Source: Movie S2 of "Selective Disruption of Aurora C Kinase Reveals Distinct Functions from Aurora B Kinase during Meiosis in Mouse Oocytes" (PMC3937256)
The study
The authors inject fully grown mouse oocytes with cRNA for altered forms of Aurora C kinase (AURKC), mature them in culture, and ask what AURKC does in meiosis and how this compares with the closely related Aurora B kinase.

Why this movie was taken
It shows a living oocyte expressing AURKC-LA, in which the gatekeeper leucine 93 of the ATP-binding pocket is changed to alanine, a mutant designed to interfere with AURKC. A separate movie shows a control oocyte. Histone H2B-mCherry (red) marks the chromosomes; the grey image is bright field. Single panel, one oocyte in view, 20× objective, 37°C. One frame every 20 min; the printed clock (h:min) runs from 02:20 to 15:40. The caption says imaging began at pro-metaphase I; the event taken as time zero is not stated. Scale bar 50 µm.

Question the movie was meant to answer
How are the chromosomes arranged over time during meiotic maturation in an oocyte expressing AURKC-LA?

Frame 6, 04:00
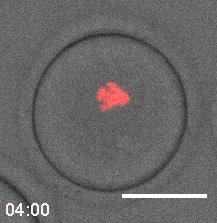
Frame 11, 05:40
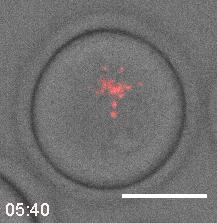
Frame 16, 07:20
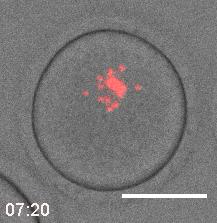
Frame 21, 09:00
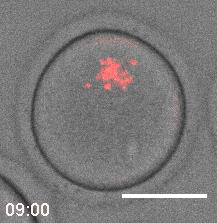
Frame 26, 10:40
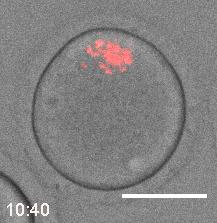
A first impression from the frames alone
The bar turns by about 50 degrees while the outliers on either side stay in place. Seen: at 06:00 the bar lies roughly parallel to the nearest cortex. By 07:20-08:00 it is steeply oblique, turned by about 50 degrees. Over the same frames, two bodies about 29-31 µm apart on opposite flanks barely move, and the line joining them turns by only about 5 degrees (estimates from the contact sheets). Inference: a rigid spindle rotating as a whole should carry its outliers round with it. The bivalents may instead have switched from one pole axis to another. At 06:00 bodies lie on four sides of the bar, which would suit a multipolar spindle or poorly clustered organising centres whose dominant axis changed. The notes say only that the spindle turned or its chromosomes rearranged, and do not use the fixed outliers to separate these. Alternatives are outliers that are not attached to the spindle, or an out-of-plane tilt.

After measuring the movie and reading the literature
Chromosome bar turns; one stray does not follow
In one mouse egg with disabled Aurora C, the main bar of chromosomes changed direction by about 40 degrees, two of three trackable stray chromosome bodies partly turned with it and one did not, which looks like ordinary turning plus disorder rather than proof that the spindle found a new axis.

The decisive test, watching spindle poles while the bar turns, cannot be run: this movie shows only chromatin, every 20 min, in one oocyte. What follows concerns one event.

The observation stands. The dense chromosome bar lies nearly parallel to the upper cortex at 05:20-06:00 and steeply oblique at 07:20-08:00, a net turn of 38° from 06:00 or 52° from 05:20. The two flanking bodies stay 29-31 µm apart and their joining line turns 3.5°. Stage drift and focus do not explain it.

But 'outliers stay in place' is selective. The bar also rose about 4 µm. About its moving centre, by 08:00, two of three tracked bodies had turned with it (31° and 26°) and only the left went the other way (21°), missing a rigid turn by 15.8 µm. Registration, which needs no hand tracking and recovers a synthetic 40° turn, gives 25° for all chromatin and 25°, weakly, for everything except the bar, whereas the bar alone gives about 50° on a broad peak. At 07:20, just after the jump, all four tracked bodies lagged.

So the array did not turn as one rigid projected object, which supports part of the inference. It did turn in part, which does not favour a fixed set of outliers around a new axis. I first favoured a bar that loosens and re-forms, but its share of chromatin did not fall (0.42, 0.42, 0.40, 0.51). I now favour partial spindle turning with poorly attached bivalents (50%), over re-formation alone (27%), a pole-axis switch (13%) and projection or mistaken identity (10%). Turning itself is unremarkable: a compact plate in a second AURKC-LA oocyte turned 44° and the control plate about 20°. Separation from outliers could not be tested in the four other movies.

The authors report oscillation between near-alignment and misalignment, and Fig 6D shows this period with arrows on other bodies. Fig 6B shows AURKC-LA spindles bipolar or frayed, with strays at flanks and poles, enough to place bodies on four sides; Fig S1 shows scattered bivalents in an arrested oocyte. Unstable spindles with stray chromosomes are known (PMC7253481), and a link of AURKC to organising-centre clustering is stated in PMC8102010. What is left is a small measured detail, one lateral body not following the bar in one oocyte. Whether it depends on AURKC, or on poles, is untested.

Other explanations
1. The bar re-forms from different bivalents without spindle turning: about 0.27. For: angle wavers over frames 10-15; bodies leave and join the mass. Against: the bar does not loosen on the bright frames; its share of chromatin signal is 0.42, 0.42, 0.40, 0.51 at frames 12, 14, 16, 18 and its area 92, 103, 90, 110 µm2; the other chromatin turns too.
2. Dominant axis switches in a multipolar or poorly clustered spindle (first reader): about 0.13. For: bodies on four sides at 06:00; PMC8102010 says AURKC helps cluster organising centres and that keeping it away gives multipolar spindles. Against: in the three fixed AURKC-LA spindles of Fig 6B two are bipolar and one frayed, none clearly multipolar; Fig 5A and 5E AURKC-LA examples look two-sided; four-sided strays also fit a bipolar spindle.
3. Projection, tilt or mistaken identity: about 0.10. A tilt about the left-right line would spare both lateral bodies but should keep the bar's x extent, which falls by a third. Combined 3D turning cannot be excluded. Lateral-pair identity is fairly safe (short steps compared with spacing); lower bodies less so.

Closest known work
Nearest for the event: PMC3937256 (opened; source), same oocyte and the alignment/misalignment oscillation. Left as new: only the measured difference between the bar's turn and one lateral body, n = 1.
Nearest for the mechanism: PMC7253481 (opened, passages), control mouse oocytes make multiple attempts to turn an apolar or multipolar microtubule mass into a stable bipolar spindle; Ndc80-deleted oocytes have dynamic aberrant spindle shapes and chromosomes that fall off. Differs: gene, labelled microtubules, 3D; no bar-versus-outlier turn in the passages read.
PMC8102010 (opened, passages): states the AURKC organising-centre role, citing Balboula 2016 (PMC5087654, not in the open collection, so unread).
PMC12457643 (opened, passages): inner and outer bivalents behave differently when KIF11 is low; no axis turn.
PMC5797964 (opened, passages): excess HSET scatters chromosomes that never fully align.
PMC8448345 (abstract only): meiosis II spindle rotation after fertilisation; different stage.
PMC11461192 (opened; search words gave no match).

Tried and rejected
My own first explanation, that the bar loosened and re-formed without turning, was tested by the bar's share of signal and by registration and lost ground. Whole-oocyte drift: rejected. Focus alternation: rejected, same-brightness frames agree. Threshold choice: rejected for frames 16-18, but matters at 13-15. Axis of all chromatin by moments: unusable, aspect 1.05-1.19. Component-labelling orientation in a check: discarded, merged bar with neighbours. S5 left oocyte as replicate: rejected, axis too noisy. Simple tilt about the lateral pair: disfavoured.

